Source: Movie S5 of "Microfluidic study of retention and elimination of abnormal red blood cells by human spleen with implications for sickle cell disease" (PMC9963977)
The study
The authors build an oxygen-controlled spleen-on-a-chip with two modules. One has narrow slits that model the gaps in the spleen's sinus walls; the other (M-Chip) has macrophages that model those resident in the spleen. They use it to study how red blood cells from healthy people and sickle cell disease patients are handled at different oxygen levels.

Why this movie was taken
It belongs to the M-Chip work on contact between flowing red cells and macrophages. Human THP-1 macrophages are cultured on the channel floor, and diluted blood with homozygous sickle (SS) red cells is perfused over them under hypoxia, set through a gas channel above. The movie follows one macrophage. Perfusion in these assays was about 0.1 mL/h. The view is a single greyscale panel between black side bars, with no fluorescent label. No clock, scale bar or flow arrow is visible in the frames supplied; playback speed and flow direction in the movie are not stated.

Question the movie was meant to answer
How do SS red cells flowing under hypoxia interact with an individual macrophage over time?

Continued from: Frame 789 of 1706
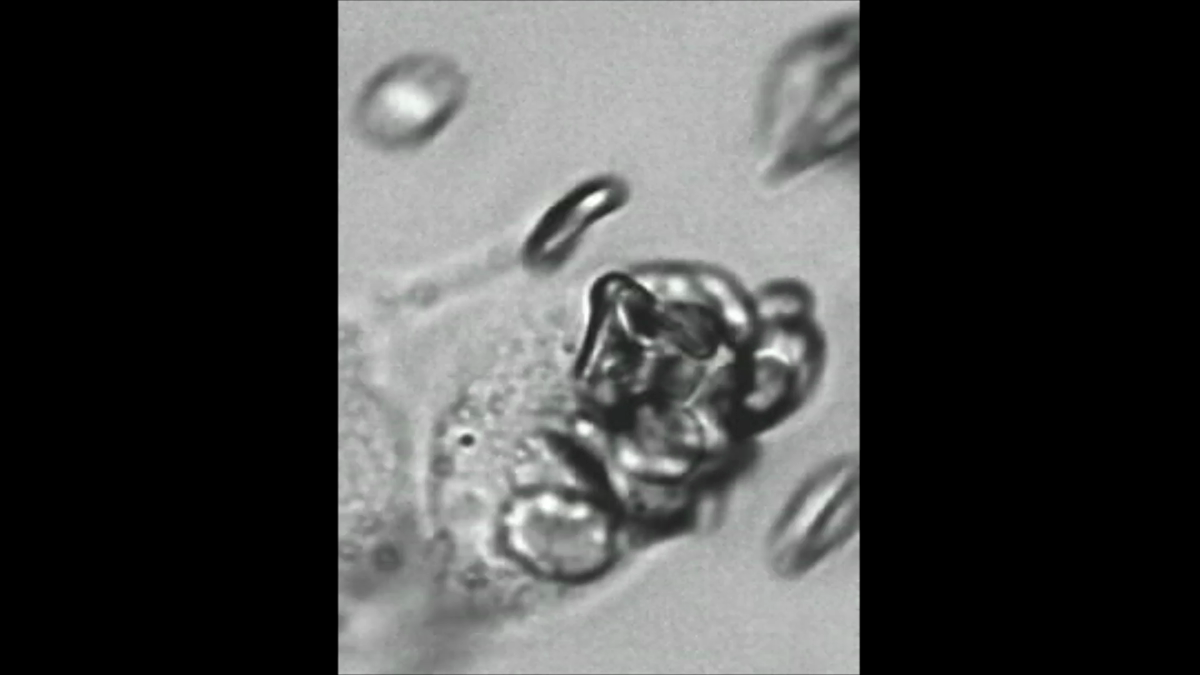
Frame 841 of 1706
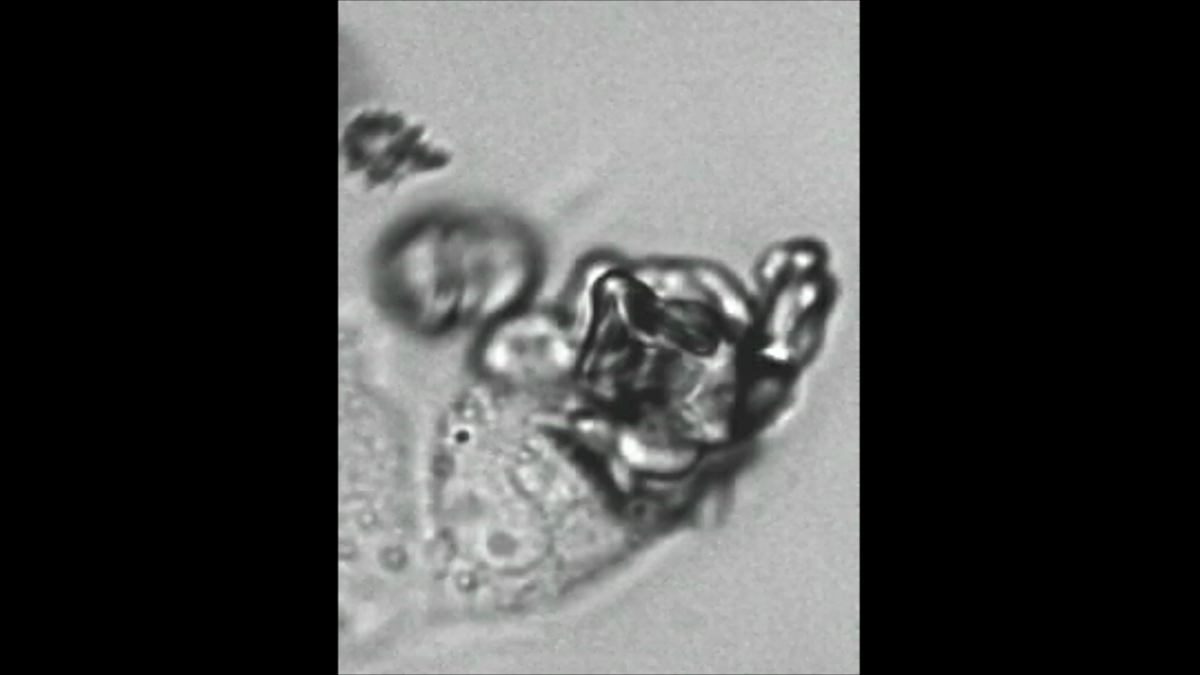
The macrophage keeps its anchored cluster, but most new contacts still fail, probably because they form too few bonds before flow pulls the cells away. The scalloped cell shows an intermediate state: it creeps from the nuclear end along the cluster's inner side, far slower than the free cells sweeping past, and then leaves. It was probably rolling or dragging on short-lived bonds, though friction against the captives could also slow it. The bent rod by the long process is lost early, and folded, pale and rod-like cells touch down without staying.

On the outer side, the curved, lobed captive straightens early and holds that pose through most of the interval. At the end its free end swings further outward while its base stays joined to the cluster, as expected of a cell tethered at one end. Its hold may therefore depend on other captives more than on the macrophage.

Late on, a small rounded cell and another lobe appear against the tip, with a large oval body alongside, all untested. The nucleus is uncovered again, and no engulfing cup is evident.

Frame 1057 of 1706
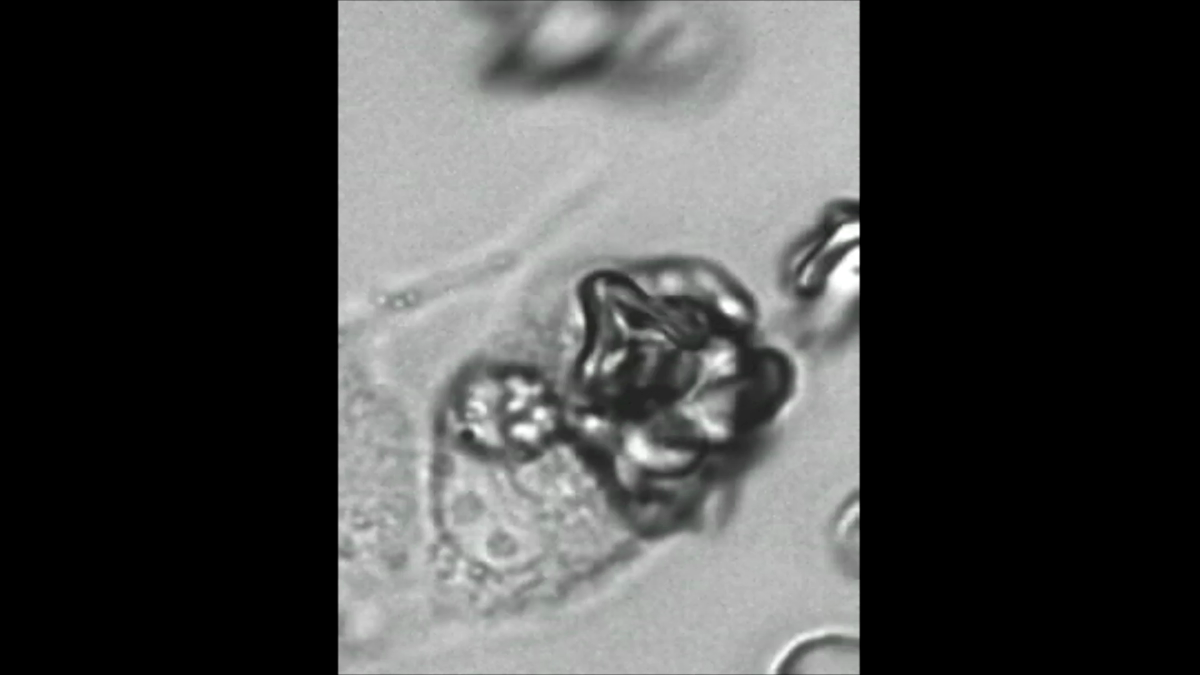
The cluster's core survives while its weakly held outer arm is lost, which supports the idea that this arm depended on other captives. Early on, the arm swings out, a gap opens at its base and it is gone as a unit, leaving only the compact knob of the outer captive, which keeps its place to the end. Flow probably pulled it off where drag was greatest and bonds fewest. The cells by the tip are also lost early.

A slender, sickle-shaped cell then passes below the base, swings round the cluster's outer side and briefly rests in the place the arm had held, but it too is gone in the next step. The same site thus fails to hold even a classically sickled cell. A polygonal cell, several rounded cells and bulky clumps also approach or overlie the macrophage and cluster, and none stays.

Late on, a broad-faced cell settles just beyond the outer side, turns to a folded profile and holds its pose. A faint strand appears with it, between it and the cluster, so a thin membrane extension might tether it, though binding to the channel floor is equally possible.

A rough-surfaced, speckled red cell, perhaps polymer-distorted or crenated, now touches the cluster's inner side above the nucleus, untested. The core captives shift only slightly, with no evident engulfing cup.

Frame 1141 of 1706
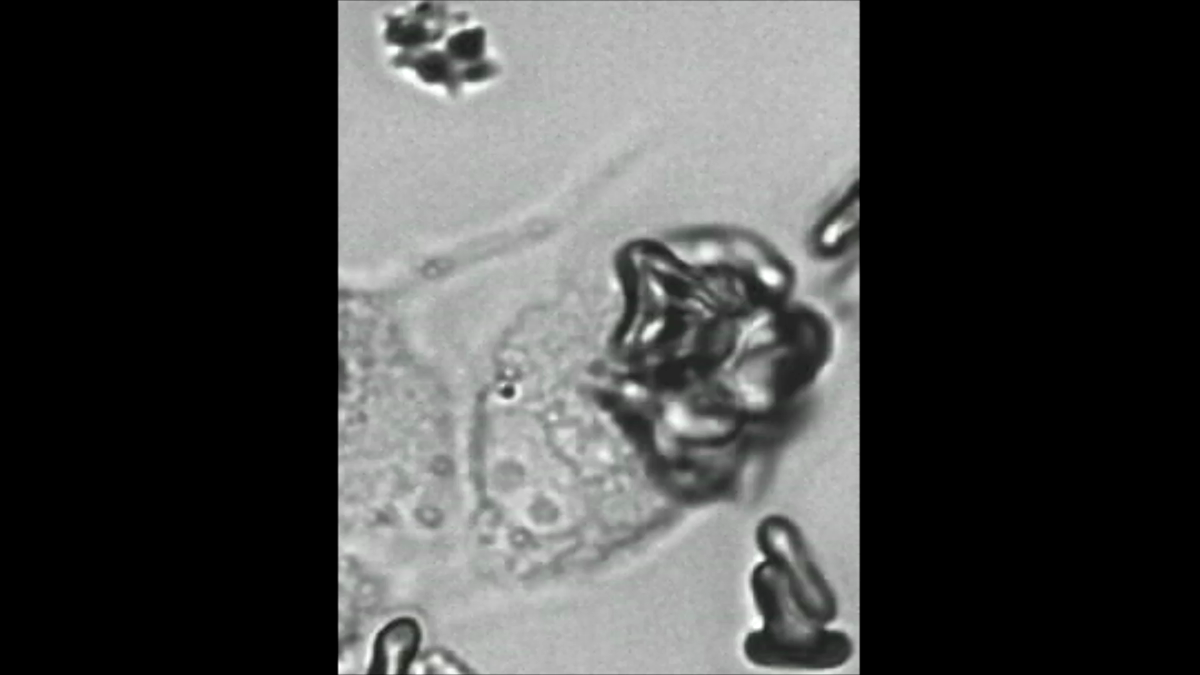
The macrophage and its core cluster now behave as one stable unit: the captives keep the same packing while new arrivals come and go, so accumulation over the macrophage has stalled. The macrophage, its neighbour, the long process and the captives all move together at the end, which is a shift of view, not crawling.

The speckled cell leaves early, uncovering the same dark granule and both nucleoli, so its contact was brief. A small, dense, round cell then shows how an outlying captive can recruit. It reaches the base, rounds the cluster's outer side without being held, slows, and meets the folded outlier beyond, where it stops and overlaps it for the middle of the interval. The main cluster guided this cell past, and the outlier caught it, perhaps because the small gap behind the cluster shelters it from flow or because the two red cells bind.

A box-like cell later takes much the same route round the base and outer side. As it passes, the dense cell shifts and a gap opens beneath the outlier's tip, so the hold may be weakening when the view shift cuts off that site. A rod-shaped cell beyond the neighbouring macrophage has held still since early on, probably attached. A stack of rods, consistent with sickled cells sticking together, is untested. No engulfing cup is evident.

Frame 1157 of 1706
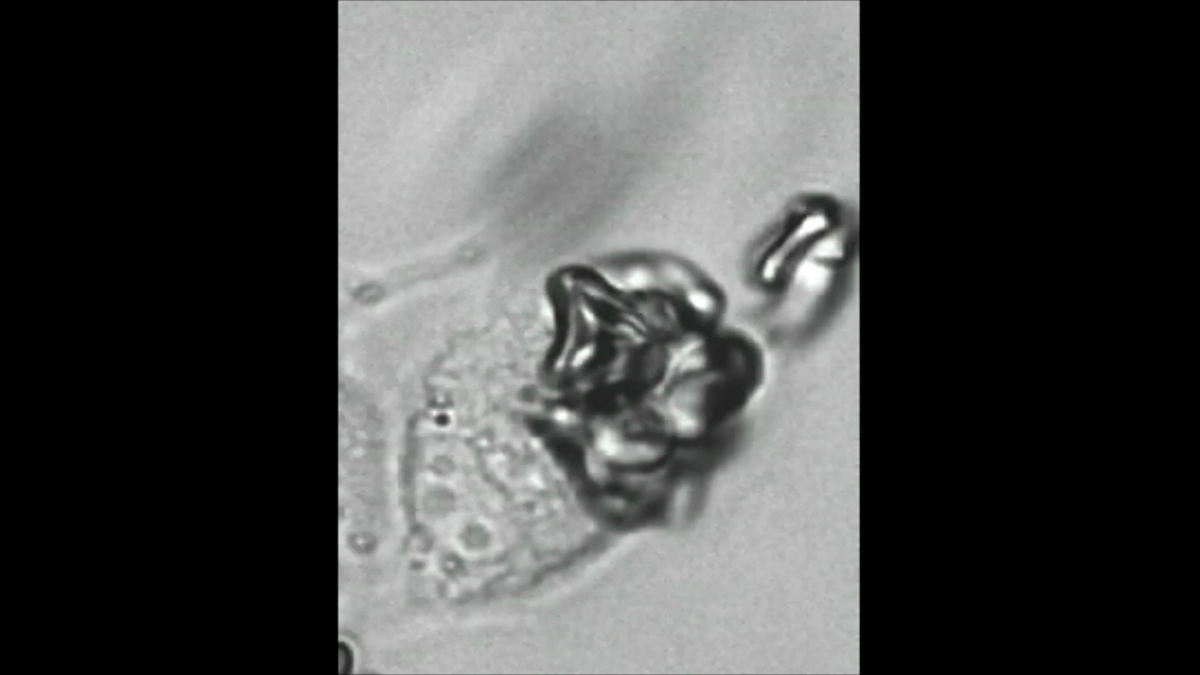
The macrophage holds its core cluster unchanged: captives and host move together with the shifting view, and no captive turns, repacks or disappears. The same shift uncovers the outlying folded cell beside a pale, elongated neighbour, both keeping their place relative to the macrophage. The dense, round cell that had been caught there is no longer to be seen, so it was probably lost while that site was out of view. The pale neighbour resembles the bright face already beside the folded cell before the dense cell arrived, so it is probably an older partner uncovered again. A red cell caught by another red cell may thus be held only for a time. The remaining two may share an attachment to the channel floor; a tether to the macrophage remains unproven.

The rod-like stack leaves early. A group with rounder outlines appears along its path, so if it is the same one, some "rods" were disc-shaped cells seen edge-on rather than sickled cells. A spiky red-cell clump leaves in the same general direction, from the nuclear end toward the captive side, so the cluster probably sits in the macrophage's downstream shelter, where drag may be weaker. A blurred body crosses late, probably too high to make contact. No engulfing cup is evident.

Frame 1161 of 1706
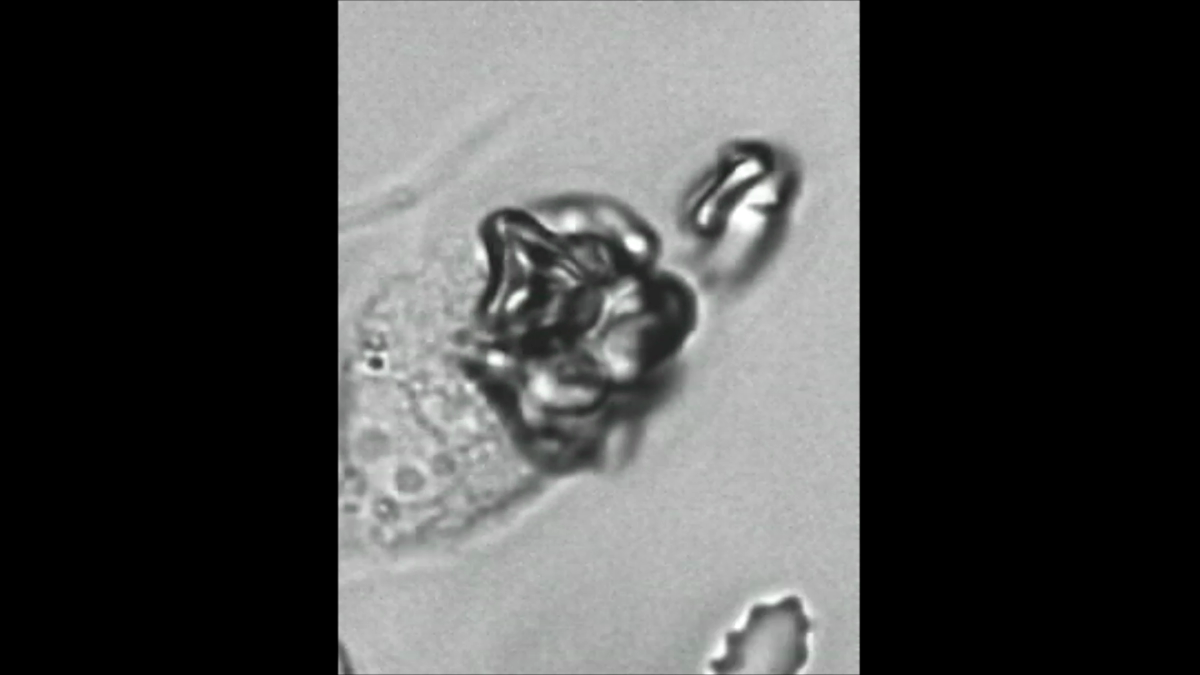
The macrophage keeps its core cluster locked in the same packing, and the outlying pair also stays put. Captives, dark granule and pair all shift together as the view continues to move, so neither the macrophage nor its captives have crawled. The folded cell and its pale neighbour keep their spacing from the cluster while the blurred body overhead is swept away at once. This modestly strengthens the case that both are attached, though a tether to the macrophage is still unproven.

A red cell with a scalloped margin and pale centre then arrives, well clear of the macrophage; its position would already have been in view just before, so the shift alone did not uncover it. Polymer bundles growing in several directions could push out such projections, as in the "holly-leaf" cells known from deoxygenated SS blood, but crenation from dehydration or surface effects is equally possible. It has not touched the macrophage, and no engulfing cup is evident.

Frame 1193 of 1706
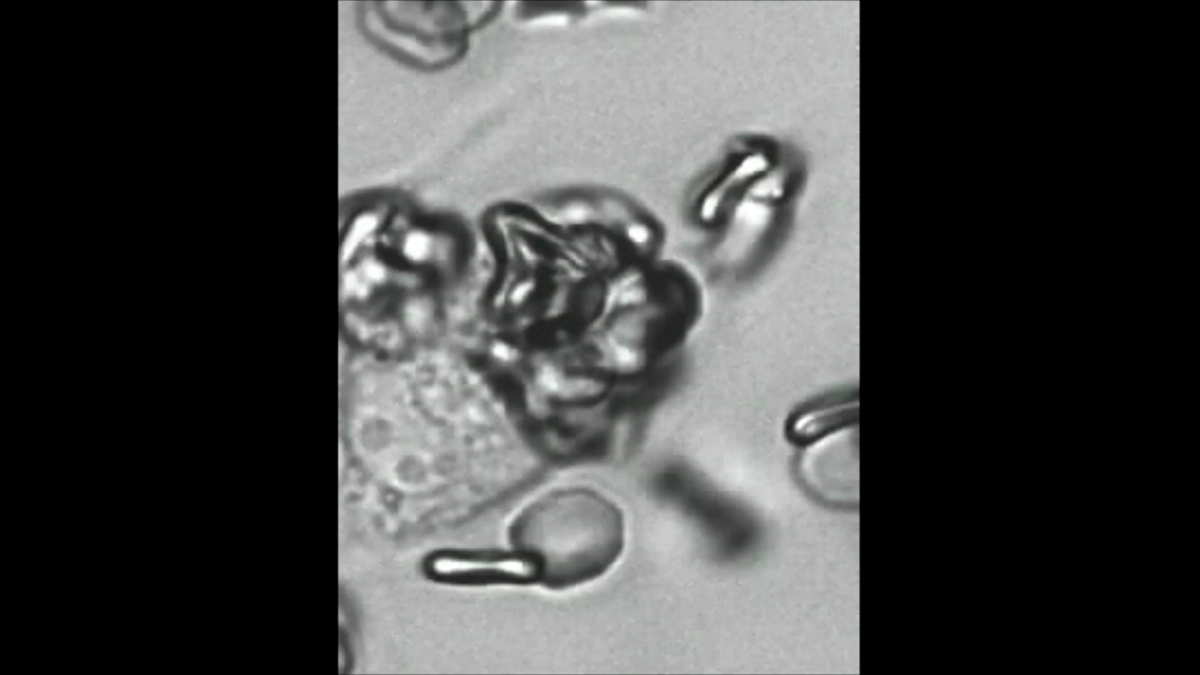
The macrophage's core cluster and the outlying pair stay firmly held through a burst of traffic, with no new lasting catch. The scalloped cell moves on beyond the macrophage and leaves without touching it, and a dark, notched cell passes the other flank along a similar course. Both travel from the nuclear end toward the captive side, which strengthens the idea that the cluster sits downstream of the macrophage.

The passing cells differ greatly: spiky, dark cells share the stream with smooth discs. Common oxygen and medium alone cannot readily explain this, so the cells probably differ in haemoglobin S concentration, protective fetal haemoglobin or dehydration. A dumbbell-shaped cell now overhead looks like a biconcave disc edge-on, which supports the view that some "rods" are not sickled.

A bulky, knobbly body, probably a red-cell clump, now covers the macrophage's dark granule beside the cluster, and a disc and rod lie just off its lower margin; their retention is untested. The captives keep their packing, with no engulfing cup evident.

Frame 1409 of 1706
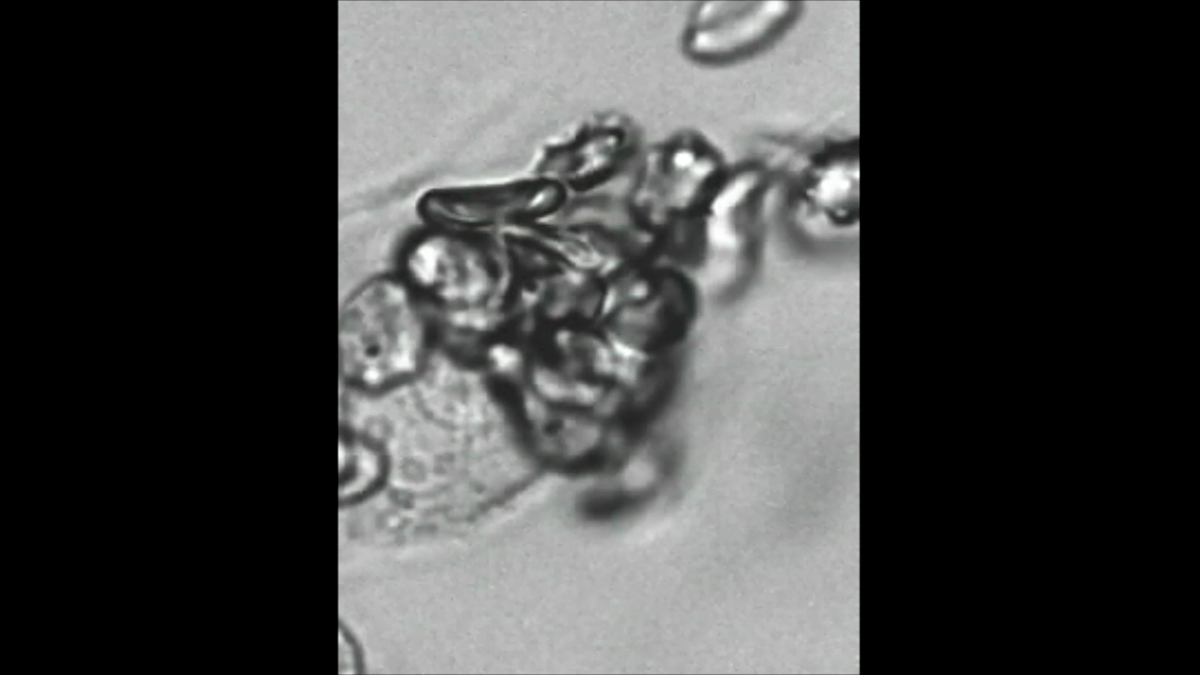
The macrophage's captive mass is growing again, so the stalled accumulation I described was only a pause. The knobbly clump, disc and rod leave early, and a quiet spell follows. On the outer side, a cell then arrives beyond the pale outlier, and in the same step the folded outlier tilts until it meets the cluster, making a chain. That timing suggests the newcomer pushed it, though a membrane strand pulling it remains possible.

Next, a bulky red-cell clump sweeps over the nuclear end and meets the cluster. Four cells are left against the side facing the flow. A round, dense-rimmed cell sits against the inner side and holds to the end. A long, folded cell and a jagged one swing into place at the tip as a joined pair and also hold; the jagged cell first looks like a rod because it stands edge-on. The clump probably shed some of these cells, so one arrival can deliver several captives. In related chip experiments, clusters and captives stuck to macrophages likewise capture or slow passing cells [PMC10752522].

The fourth, a pale scalloped cell, rests against the base for about 50 frames, then slides along the inner side. It now covers the macrophage's dark granule, which shows through it and is no sign of uptake. It was held weakly, or only leaned there. The blurred body at the base is untested. No engulfing cup is evident.

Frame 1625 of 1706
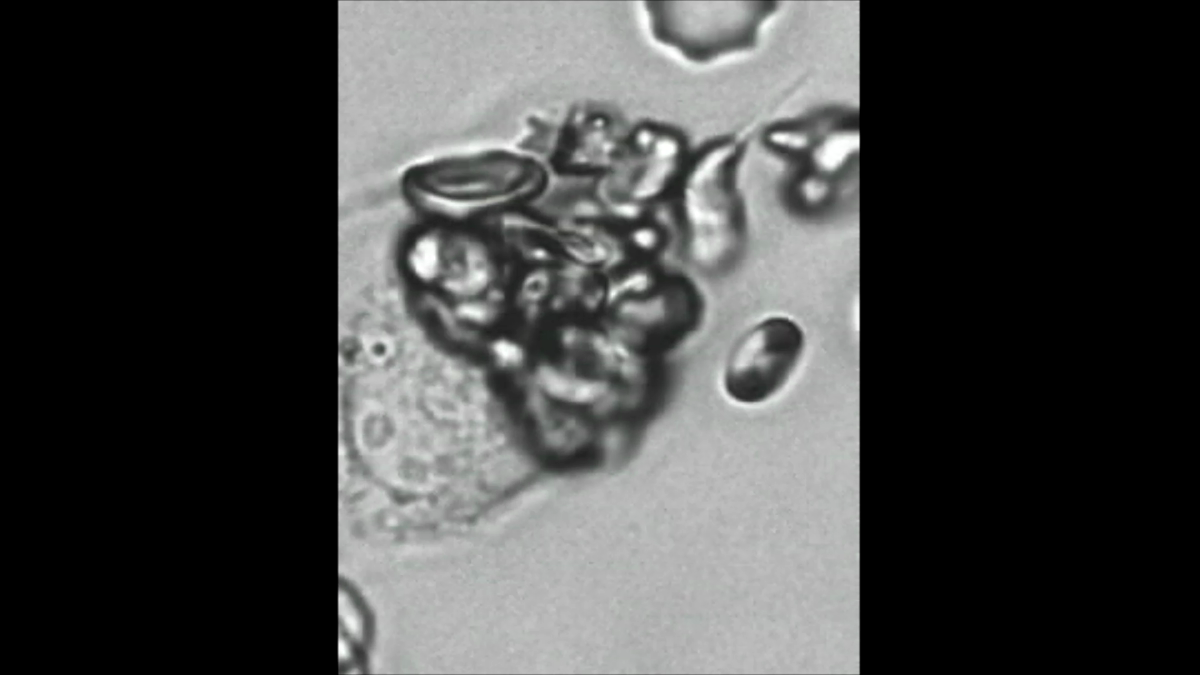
The macrophage's captive mass holds and settles, while two cells creep around its edges without being kept. The jagged cell at the tip changes outline but keeps its place, and the long folded cell beside it opens from a narrow profile to a broad oval late on. It probably rolled on its attachment without letting go.

A dark, ridged, pointed cell, probably stiffened by aligned haemoglobin S fibres, arrives at the base and drags along the cluster's whole outer face to the chain. There one end stays beside the curved outlier while the cell swings round to point downstream, then it leaves. It keeps its rigid outline as it turns, and along the chain it moves at less than half the pace of a free cell near the floor, as expected of a series of short-lived bonds, although friction could also brake it. The pale scalloped cell leaves the granule, probably rounds the inner side, and creeps past the tip at a similarly slow rate.

Free cells themselves now travel several times more slowly than in the first half of the movie, so drag on the captives is probably lower. Slower traffic favours holding cells, and persistence here is a weaker test of adhesion.

A fine strand runs outward from the curved outlier. It was faintly visible before the ridged cell came, so that cell's departure did not pull it out; its origin remains uncertain. The blurred body at the base is gone early. No engulfing cup is evident.

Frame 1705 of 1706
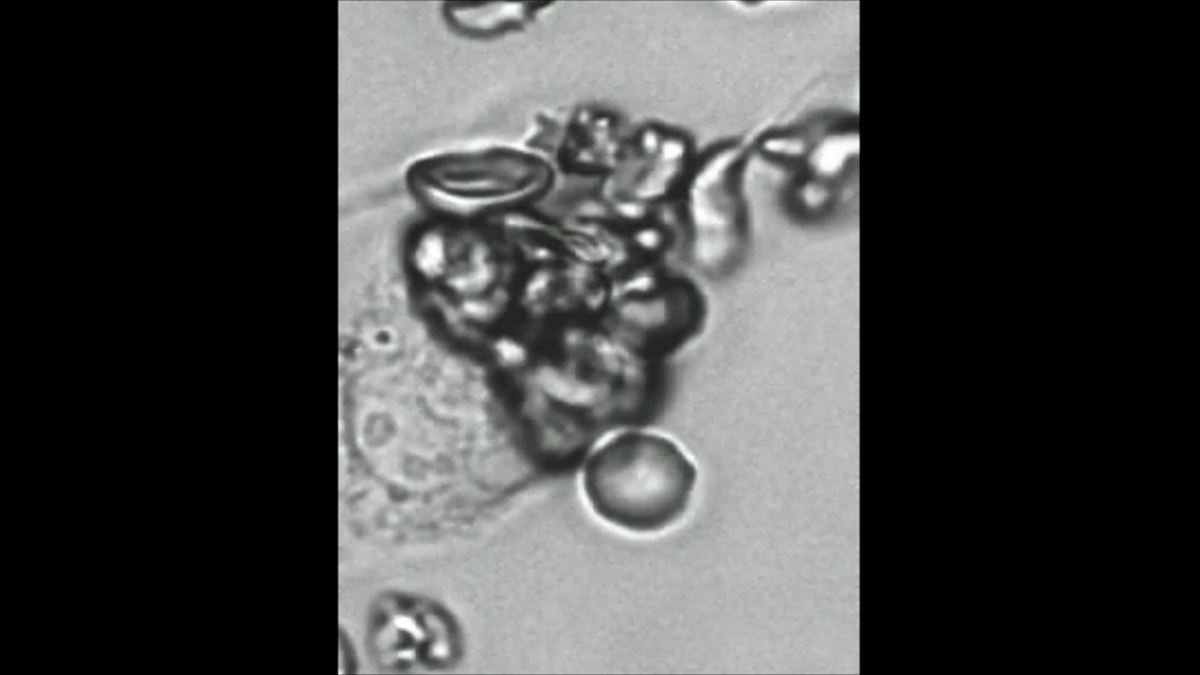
The macrophage ends the movie holding its captive mass almost unchanged. A red cell tumbles along its margin, going from tilted disc to edge-on dumbbell to round face while advancing steadily. This confirms that such "rods" can be turning discs, probably with little polymer. It ends against the cluster's base with only slight slowing, so a bond is untested. A second disc turns as it passes the outer chain and leaves. The scalloped cell creeps out of view several-fold more slowly than the tumbling disc, perhaps dragging near the floor.

The curved outlier and its outer neighbour keep their places, and their tips nearly meet at the end. The strand persists, which makes a stable process or tether more likely than a passing fold, but its origin is unresolved.

Overall, the macrophage anchors hypoxic SS cells, and captives probably recruit more. No engulfing cup is evident, though the crowded mass could hide uptake beneath it. A jagged, probably polymer-distorted cell is arriving, its fate unknown.

